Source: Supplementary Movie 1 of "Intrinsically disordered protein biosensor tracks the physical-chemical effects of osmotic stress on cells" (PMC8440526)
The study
The authors place a plant intrinsically disordered protein, Arabidopsis AtLEA4-5, between a donor (mCerulean3) and an acceptor (Citrine) fluorescent protein. They test whether this sensor, SED1, can be used to study osmotic stress inside living cells.

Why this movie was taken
It is part of the single-cell tests of SED1 by fluorescence lifetime imaging. Live budding yeast (Saccharomyces cerevisiae) expressing SED1 are exposed to 1 M NaCl at time 0. Colour shows the donor fluorescence lifetime in nanoseconds, not the amount of sensor; energy transfer to the acceptor shortens this lifetime. The colour bar is not in the frames, so the exact scale cannot be read here (it is the one in the paper's Fig. 4c). Donor excited at 440 nm, emission collected at 450–515 nm, confocal microscope. Single panel, many separate cells; 20 frames, with a printed clock from -3 to 16 min, so about 1 min apart. Scale bar 10 µm.

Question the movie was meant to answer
Do the donor lifetime and the size of individual cells change around the salt treatment, if so when, and do all cells behave alike?

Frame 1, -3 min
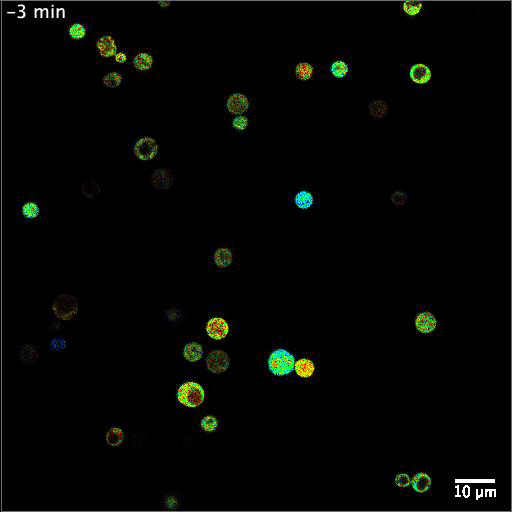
These budding yeast carry SED1 in the cytosol: AtLEA4-5, a disordered plant protein, links mCerulean3 to Citrine. Work on LEA proteins suggests that such a chain compacts as water is withdrawn and the interior becomes crowded. That would bring the fluorophores closer, increase energy transfer and shorten the donor lifetime. A yeast cell normally holds more solute than its medium, so water presses the membrane against an elastic wall as turgor. In 1 M NaCl, water should leave within seconds to a minute, shrinking cytoplasm and vacuole. Yeast typically recover by making and retaining glycerol through the HOG pathway, over tens of minutes or longer at this dose. The experiment asks whether lifetime and size follow that loss in each cell.

Three minutes before salt, the cells look turgid: round, smooth-edged and mostly about 4–6 µm across. Several show a thin shell of sensor around a large dim centre, most likely the vacuole, which excludes SED1. The population is already uneven. Two touching cells, one large and one small, have clearly different lifetimes, so resting sensor state probably varies with physiology, crowding or sensor maturation. Brightness also varies, reflecting expression or focal depth, and pixel-scale speckle is probably photon noise. Each cell must therefore be its own baseline.

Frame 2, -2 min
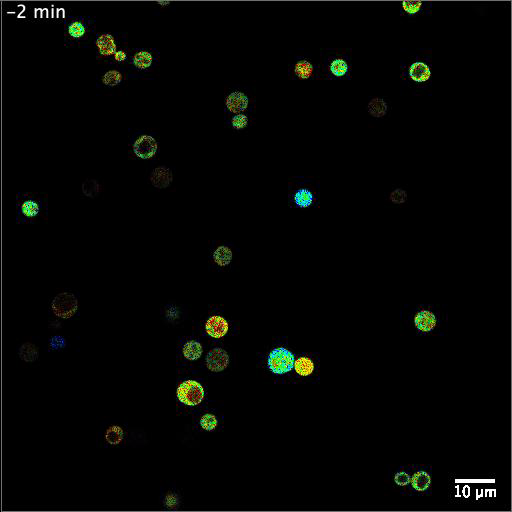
The yeast remain at their pre-salt steady state: over this minute no cell clearly shrinks, swells or shifts its overall donor lifetime. Turgor and cytosolic crowding are therefore probably stable, leaving SED1's average conformation unchanged.

The differences between cells persist. The touching large and small cells keep their contrasting lifetimes, and another isolated cell stays distinct from most of the population, so these are lasting properties of individual cells rather than momentary noise. Whether they reflect crowding, the fraction of Citrine that has matured or something else cannot be told here. By contrast, the fine speckle rearranges within each cell while its overall lifetime holds, which supports the earlier photon-noise reading. The large cell with an off-centre dim compartment, probably its vacuole, keeps the same layout. One minute of imaging causes no obvious lifetime drift, so a later shift well beyond this flicker would be meaningful.

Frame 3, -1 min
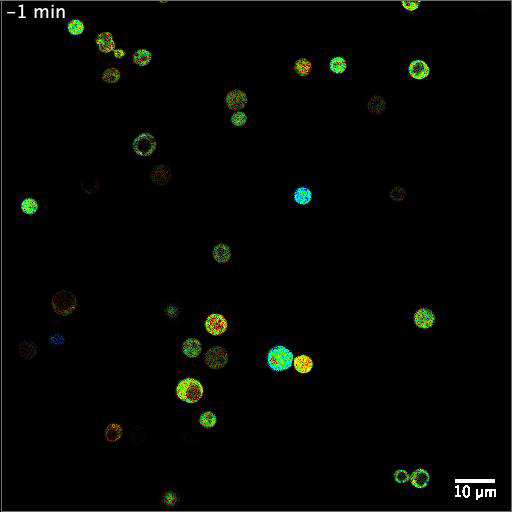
The yeast are still at rest one minute before salt: each well-lit cell keeps its size, its vacuole layout and its overall donor lifetime, so water balance and average SED1 conformation probably remain steady. The whole field shifts slightly together, which is drift rather than cell movement. The touching pair and the isolated outlier keep their distinct lifetimes for a third reading, so each has a usable baseline of its own. One very faint cell seems to change lifetime, but with so few photons, and probably lying out of focus, it is weak evidence of a real change in sensor state.

One feature within cells does persist. In the larger touching cell, a small off-centre patch differs in lifetime from the surrounding cytosol in both frames, so it is not just random speckle. It may be a vacuole or other compartment poor in SED1, where autofluorescence or stray light counts for more; locally different sensor folding is possible but less likely.

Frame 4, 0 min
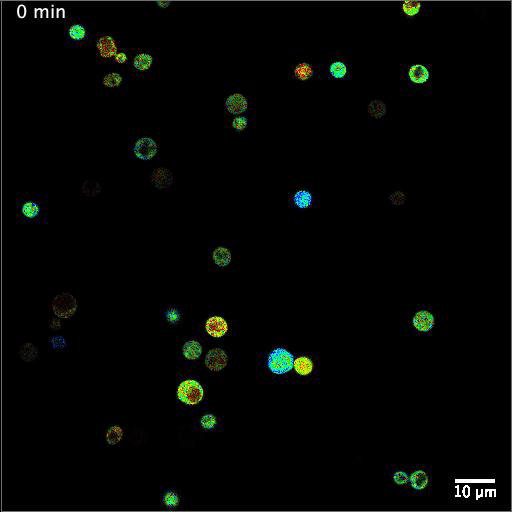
The yeast are just meeting the salt, and SED1 is already responding across the population, before any cell has clearly collapsed. Most cells keep their baseline size and vacuole layout, including the hollow cells and the large touching cell. Many look about 3–4% narrower, but cells that do not join the lifetime response narrow just as much, so focus could account for it. Water loss is therefore either just beginning or not yet resolvable; the salt may still be mixing in.

The donor lifetime is the clearer sign. About four in five cells, including the isolated outlier and both touching cells, shift modestly in the same direction, beyond the scatter of the three earlier minutes. Early cytosolic crowding that compacts AtLEA4-5 would fit a shared shortening, but without the scale its direction cannot be confirmed. Two cells at the other extreme, the mother-sized cell with a small attached partner and an isolated cell, move slightly the opposite way, so they are not simply slow to respond. Some small cells also brighten and a faint one appears, probably because adding salt disturbed the focus. The size change in particular needs the next frames.

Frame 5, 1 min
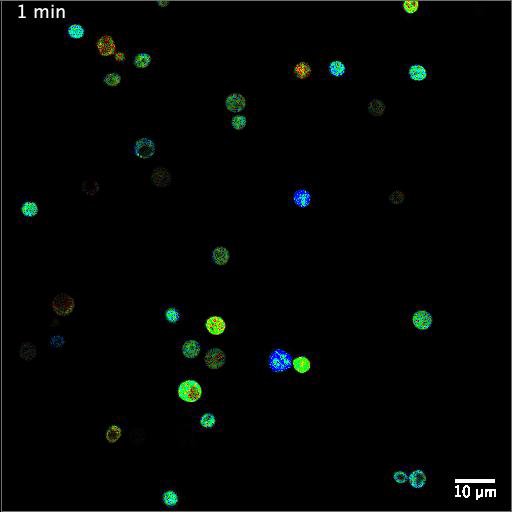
The yeast have now clearly lost water, and SED1 responds within the same minute. Many well-lit cells are roughly a tenth narrower than before salt, which would mean about a quarter less volume if they shrank evenly. The large touching cell turns from round to angular, as expected when turgor falls and the membrane and wall are no longer held taut. One hollow cell loses its dim centre as it shrinks by about a fifth in width, so its vacuole has probably shrunk or moved out of the focal plane; other hollow cells keep theirs.

Donor lifetime shifts the same way in nearly all bright cells, from different baselines, and further than at time 0; the small touching cell moves with the rest. Crowding that compacts AtLEA4-5 and shortens the lifetime would explain this, though the added salt could also act directly on the sensor or fluorophores. The mother-sized cell and the similar isolated cell do not join in, and both narrow only slightly. The mother-sized cell's small partner dims by about a third and goes the other way, perhaps through focus or sensor loss. Inside the large touching cell, patches keep a different lifetime, so its response is uneven.

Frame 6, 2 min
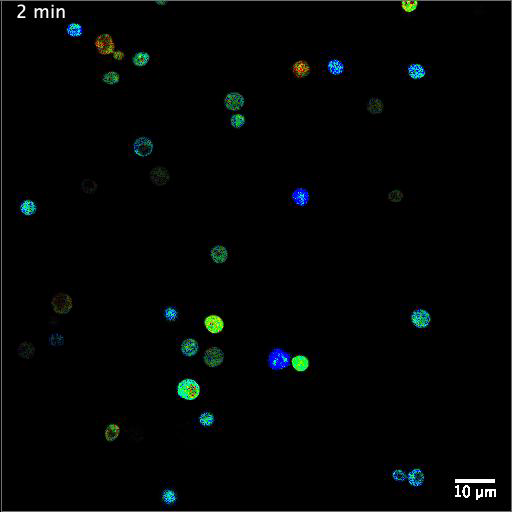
The yeast go on losing a little water, but most of the visible shrinkage came in the previous minute: several cells narrow by only a few more percent, and others hold their size. Turgor has probably largely gone, and no cell is visibly re-swelling.

SED1's response continues more clearly than the shrinkage. Donor lifetime moves further the same way in many cells, strongly in several small ones, while a few cells at the opposite extreme barely move. Small further volume losses may raise crowding steeply and compact AtLEA4-5 more; changing ions or pH could also contribute.

The large cell with the off-centre compartment is informative: its cytosol shifts, while the compartment keeps a distinct lifetime. That fits a vacuole poor in SED1, where the signal reports sensor folding weakly. In the large touching cell the differing patches shrink, though this cell and the isolated outlier now sit near one extreme, where the display may hide remaining differences.

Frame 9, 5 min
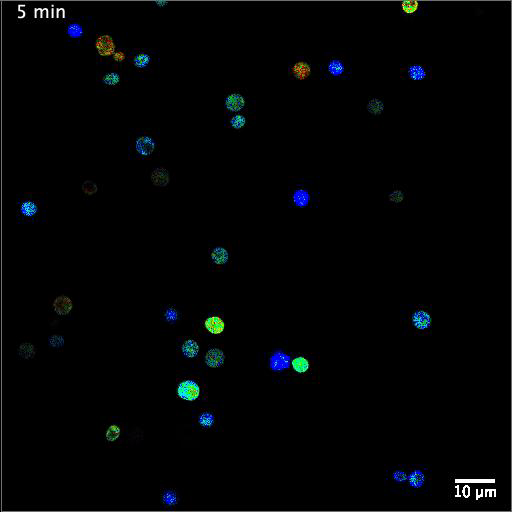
The yeast keep losing a little water from 2 to 5 min, and SED1 keeps responding. Most cells narrow by only a few percent more and none clearly re-swells, but the large touching cell loses nearly another tenth of its width and becomes more angular. Donor lifetime moves further the same way in most cells, mostly in the first of these three minutes. The lifetime therefore tracks slow, continuing shrinkage at least in part; slow rearrangement of the crowded cytosol or changing ions could add to it. The steady pre-salt baseline argues against simple imaging drift.

The vacuoles seem to take part. The largest thin-shelled cell also shrinks by about a tenth and its dark centre partly fills, another hollow pair fills in, and the dim compartment of the large compartmented cell brightens almost to the level of its cytosol while its lifetime contrast softens. Vacuoles that give up water and shrink would do this, as known in yeast under hypertonic stress (PMC9282455); a shift in focus could contribute.

The response remains uneven. The small touching cell and a bright neighbour of the compartmented cell shift only modestly, and the mother-sized cell and the similar isolated cell stay near the opposite extreme, without shrinking further. HOG-driven glycerol accumulation may have begun, but no volume recovery is visible.

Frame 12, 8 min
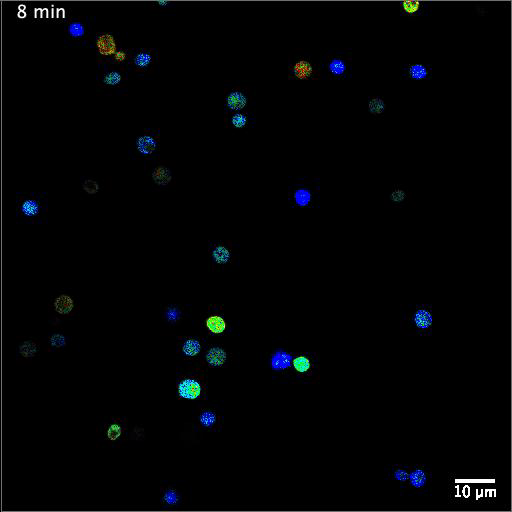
The yeast are levelling off in size, and SED1's response is slowing towards a plateau without reversing. Most cells narrow by no more than a few percent over these three minutes, close to what focus alone could give. The large touching cell stays angular and ends slightly narrower. Any glycerol made so far has not visibly restored volume or turgor.

Donor lifetime still creeps the same way in about two-thirds of cells, including some small ones and the compartmented cell's cytosol, but by far less than in the first two minutes. A cytosol that stays crowded, keeping AtLEA4-5 compact, would explain this; cells already near the display limit could hide further change. The small touching cell edges along slightly. The mother-sized cell and the similar isolated cell do not follow: both remain slightly beyond their pre-salt state in the opposite direction and are dimmer than before salt. Leaky cells losing sensor would fit that, though bleaching or focus could also dim them. The mother's faint partner only flickers.

The off-centre compartment again contrasts in lifetime with its cytosol, but it stays as bright as its surroundings. The loss of its dim outline has therefore lasted, as expected if the vacuole has shrunk or left this plane. One small cell dims, perhaps through focus or bleaching, but keeps its lifetime.

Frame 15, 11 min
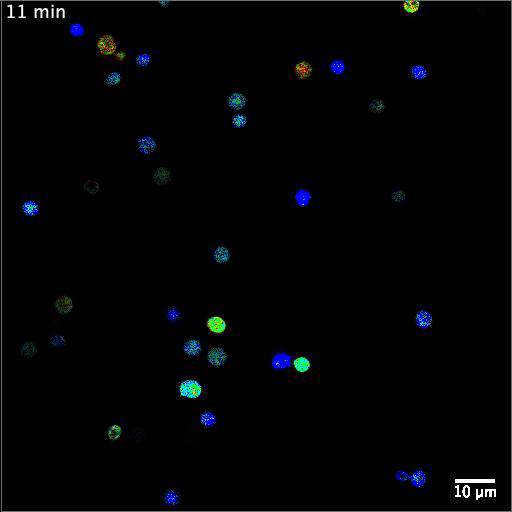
The yeast have settled into a stressed steady state: over these three minutes no cell clearly re-swells, any further shrinkage is within focus scatter, and the large touching cell stays angular. The compartmented cell has also lost its round outline and now shows a small pointed corner, which fits a wall no longer held taut by turgor. Most donor lifetimes hold within their minute-to-minute flicker, though a minority still creep on in the shared direction. The plateau includes cells of intermediate lifetime, such as the small touching cell, so the display limit alone cannot explain it. Water has probably stopped moving on balance, leaving crowding and AtLEA4-5 compaction steady, although the sensor itself could also be near its limit. In other work, severe hyperosmotic shock slowed Hog1 diffusion and nuclear import, probably through crowding, and cells in 0.8 M NaCl regained little volume in 45 min (PMC3835318), which fits the absence of visible recovery.

One faint hollow cell may still be drifting late in the shared direction, but its photons are few. The mother-sized cell's small partner wavers back and forth without a net shift. In the large cell the compartment's lifetime contrast fades and returns, which is probably noise, while its brightness stays level with the cytosol.

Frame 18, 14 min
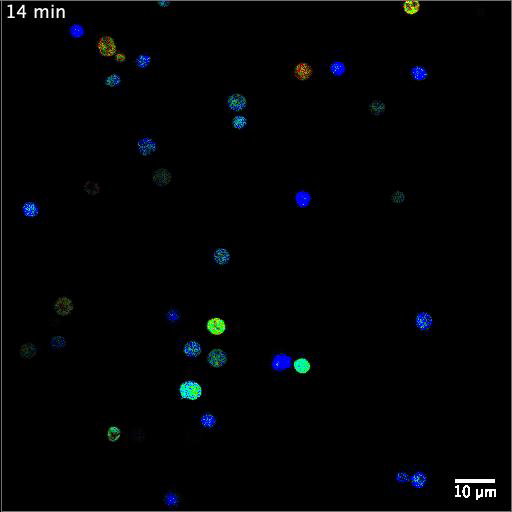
The yeast remain in the same shrunken state through 14 min: cell widths stay within frame-to-frame variation, and neither the large touching cell nor any other shows sustained re-swelling. Donor lifetimes also hold in most cells, including those of intermediate lifetime such as the small touching cell. SED1 therefore gives no sign that crowding has eased. Glycerol may be accumulating, but any gain has not yet drawn back enough water to restore visible volume. A stable lifetime could also mean that AtLEA4-5 has reached its own compaction limit, so this alone does not prove that the cytosol is unchanging.

The mother-sized cell and the similar isolated cell stay near the opposite extreme, and the small partner only wavers. The faint hollow cell that seemed to drift by 11 min fluctuates without net change, so its apparent late response has stopped or was noise. In the compartmented cell, the off-centre region remains different but less sharply outlined, which is no more than its earlier fluctuation.

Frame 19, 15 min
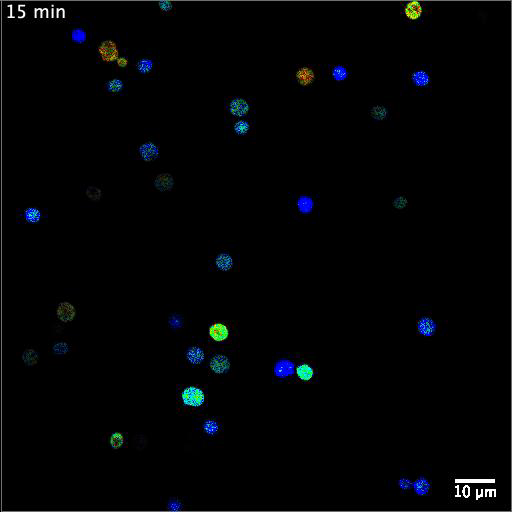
The yeast hold their shrunken state: across the field, cell widths match those at 14 min within measurement scatter, and the joint shift of all cells by about 1 µm is stage drift. Most donor lifetimes also hold, including the intermediate ones, such as the small touching cell, so SED1 reports no easing of crowding. A quarter of an hour into 1 M NaCl, any glycerol retained has still not visibly drawn water back. That fits the slow recovery known at high salt (PMC3835318), although the movie shows neither glycerol nor HOG activity.

The remaining differences look like flicker. The mother-sized cell's small partner wavers again, and the compartmented cell's off-centre region blends further into its cytosol, as it has before. A small, thin-shelled hollow cell dips back toward the opposite extreme, within the range it has covered in recent minutes. With so little sensor-filled cytosol in view, its lifetime is a poor guide to whether hollow cells respond more slowly.

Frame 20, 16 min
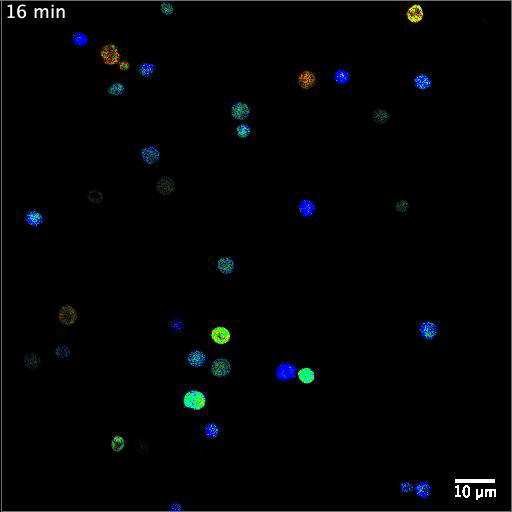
The yeast remain shrunken at 16 min, but SED1 shows a small, widespread shift back toward pre-salt lifetimes. The small touching cell, its compartmented neighbour's cytosol, the bright cell nearby and many dimmer cells all move this way together. Slight easing of crowding, letting AtLEA4-5 expand, could explain it. Yet no cell visibly re-swells, and such synchrony within one minute, while the stage is still sliding, is at least as likely to come from a focus or detection change. As the last frame, it cannot be confirmed as recovery.

The large touching cell and others near the display limit hold, where a small reversal could be hidden. The compartmented cell's off-centre region is somewhat more distinct again, so its blending at 15 min was fluctuation.

Overall, just over half of the volume loss came within about a minute of salt and most of the rest by about 5 min. SED1's response continued with that slower phase and levelled off a few minutes later. Cells differed in baseline, response size and, in a few cases, direction. Volume recovery was not seen.

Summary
Before salt (-3 to -1 min), yeast held steady size and lifetime, probably because turgor balanced water entry. SED1 fills the cytosol and is largely excluded from vacuoles. In 1 M NaCl, water leaves by osmosis. Most cells already showed a modest shared lifetime shift at 0 min; by 1 min many were about a tenth narrower, and the large touching cell became angular as turgor fell. Shrinkage then slowed: estimated from widths, just over half of the volume loss was reached by 1 min, about 70% by 2 min and nearly 90% by 5 min, with a plateau from about 6 min. Responding cells typically ended close to 20% narrower, most within a range of 5–30%. Dim vacuole-like centres filled in during the first few minutes. Donor lifetime shifted in a shared direction through this slower shrinkage and levelled off between about 8 and 11 min. Crowding that compacts AtLEA4-5 and raises energy transfer is the likely cause, consistent with its compaction under osmotic and crowding conditions in other work (PMC10837141), but direct effects of salt or pH are not excluded. Size and lifetime then mostly held to 16 min. A slight lifetime reversal in the last frame, without re-swelling and during stage drift, is probably not recovery. Glycerol accumulation and HOG activity were not visible.

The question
Partly answered. The movie clearly shows that lifetime and size both change around salt: baseline at -3 to -1 min, a modest lifetime shift in most cells at 0, clear changes in both at 1 min, slower shrinkage to about 6 min, and a lifetime plateau by about 11 min. Cells do not behave alike. The touching pair starts with different lifetimes and ends with different ones, small cells often shift strongly, and a mother-sized cell and a similar isolated cell do not follow, instead moving slightly the opposite way. Size and lifetime are not tightly coupled from cell to cell: one cell narrows by only about 5% yet shifts strongly, and a bright one narrows by a fifth yet shifts little. Without the scale, shortening is inferred rather than read. The display limit hides late changes in some cells, widths from one plane only approximate volume, and no unsalted or salt-insensitive sensor control is shown.

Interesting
First, the mother-sized cell and the isolated cell shrink by only about 5%, dim, and shift slightly opposite to the rest from time 0. They may have leaky membranes that neither hold an osmotic gradient nor retain sensor; nonfunctional Citrine alone would not explain the size, and in dimmer cells background could pull the lifetime. Confidence is moderate in the behaviour, low in the cause. Test with a viability dye, acceptor imaging and three-dimensional volumes.

Second, several hollow cells and the compartmented cell lose their dim centre by about 5 min, lastingly, and the clearest hollow cells are among the strongest shrinkers. Their vacuoles may lose water and shrink or fragment, as known in yeast under hypertonic stress (PMC9282455), buffering the cytosol. Confidence in the filling-in is moderate, but low for the mechanism, since focus could contribute. Test with a vacuole membrane marker and z-stacks.

Third, lifetime drifts for several minutes after the first rapid shrinkage. Slow further water loss, clearest in the large touching cell, accounts for part of this; the crowded cytosol may also reorganise, or ions or pH may change. Confidence is moderate in the two phases, low in any true lag behind volume. Test with microfluidic salt steps, a pH sensor, a donor-only strain and a sensor with a different linker.

